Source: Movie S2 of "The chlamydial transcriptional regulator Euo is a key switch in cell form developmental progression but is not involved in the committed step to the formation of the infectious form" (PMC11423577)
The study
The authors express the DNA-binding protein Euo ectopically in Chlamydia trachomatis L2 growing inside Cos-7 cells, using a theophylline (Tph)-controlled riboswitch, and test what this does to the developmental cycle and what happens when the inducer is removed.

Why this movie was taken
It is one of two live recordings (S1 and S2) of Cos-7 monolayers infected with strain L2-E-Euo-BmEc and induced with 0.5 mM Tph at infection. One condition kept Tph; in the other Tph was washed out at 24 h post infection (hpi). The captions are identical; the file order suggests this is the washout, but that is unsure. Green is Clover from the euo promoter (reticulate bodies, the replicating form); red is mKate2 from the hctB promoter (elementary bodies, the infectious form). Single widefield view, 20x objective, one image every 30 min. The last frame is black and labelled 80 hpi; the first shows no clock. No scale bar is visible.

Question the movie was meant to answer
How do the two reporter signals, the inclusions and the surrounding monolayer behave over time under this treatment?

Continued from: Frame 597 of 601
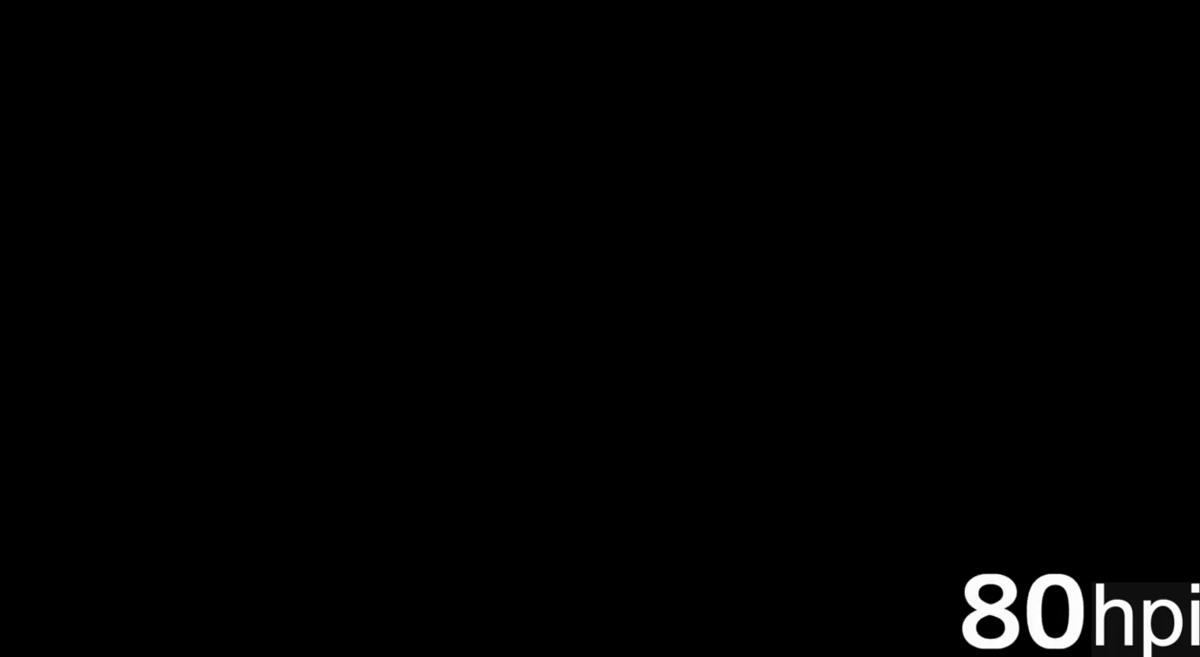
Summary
*Chlamydia trachomatis* multiplies as RBs inside host-cell inclusions, then turns some progeny into infectious EBs. Euo is known to repress late genes, so forcing its expression should hold bacteria as RBs, and inducer removal should let them proceed. At 25 hpi all of about 25 bodies carried only Clover. hctB-driven mKate2 then appeared one inclusion at a time: first near the upper edge at 27-28 hpi, in the central inclusion at 29-30, and in four by about 35. No other original body converted. Three inclusions that became visible only at 35-42 hpi gained mKate2 from about 52-55. Two early converters abruptly lost content, the mixed one at 44-45 hpi and the upper one at 50, and Clover-only satellites then grew around each, mostly 11-18 h later: probably second-round infections. Several satellites of the mixed inclusion gained mKate2 from 70-73 hpi. The central inclusion lost about a third of its mKate2 at 77 hpi, perhaps rupturing. Imaging ends there; the later early-looking still and black frames are not biology.

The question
For the reporters and inclusions, the answer is fairly clear: Clover dominates at first, a minority of inclusions gain mKate2 (frames 31-117), two of the four early converters lose content (frames 213 and 273), and satellites emerge and partly convert (frames 335-549). The companion Movie S1, from the same strain, shows no mKate2 and no satellite growth to 80 hpi, so this movie is very probably the washout and the conversion a recovery from Euo. Neither file is labelled, so that rests on the contrast. Many original Clover-only bodies never convert; several abruptly lose a third to a half of their Clover, as bright inclusions in Movie S1 also do, which fits rupture of blocked inclusions. The monolayer is essentially unanswered: uninfected cells are unlabelled, so host survival and plaques can only be inferred from these losses and from satellite spread.

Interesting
First, EB formation comes in two groups, and the later one (from 52-55 hpi) consists entirely of inclusions that appeared late. Age may therefore explain the second wave better than slow Euo decay. I am confident of the order, not the cause; tagging Euo and tracking single inclusions with and without theophylline would separate these.

Second, loss of content, not EB load, predicts spread. The two converters that lost mKate2 or Clover had satellites; the left converter and the larger central one, which kept theirs until at least 77 hpi, had none. Clover-only inclusions that collapsed, before any mKate2 appeared in them, left no clear satellites of their own, as expected if RBs are not infectious. This is moderately likely: the cases are few, the earliest specks near the mixed inclusion came only 3-6 h after its loss, and unseen parents are possible. Host-membrane labelling with faster imaging, plus calpain or myosin inhibition, would test lysis against extrusion.

Third, the late inclusions may be stalled infections that resumed, or EBs that entered around the time of washout; my confidence is low. Wider-field lineage tracking, with washing or antibody to block reinfection, would distinguish these.

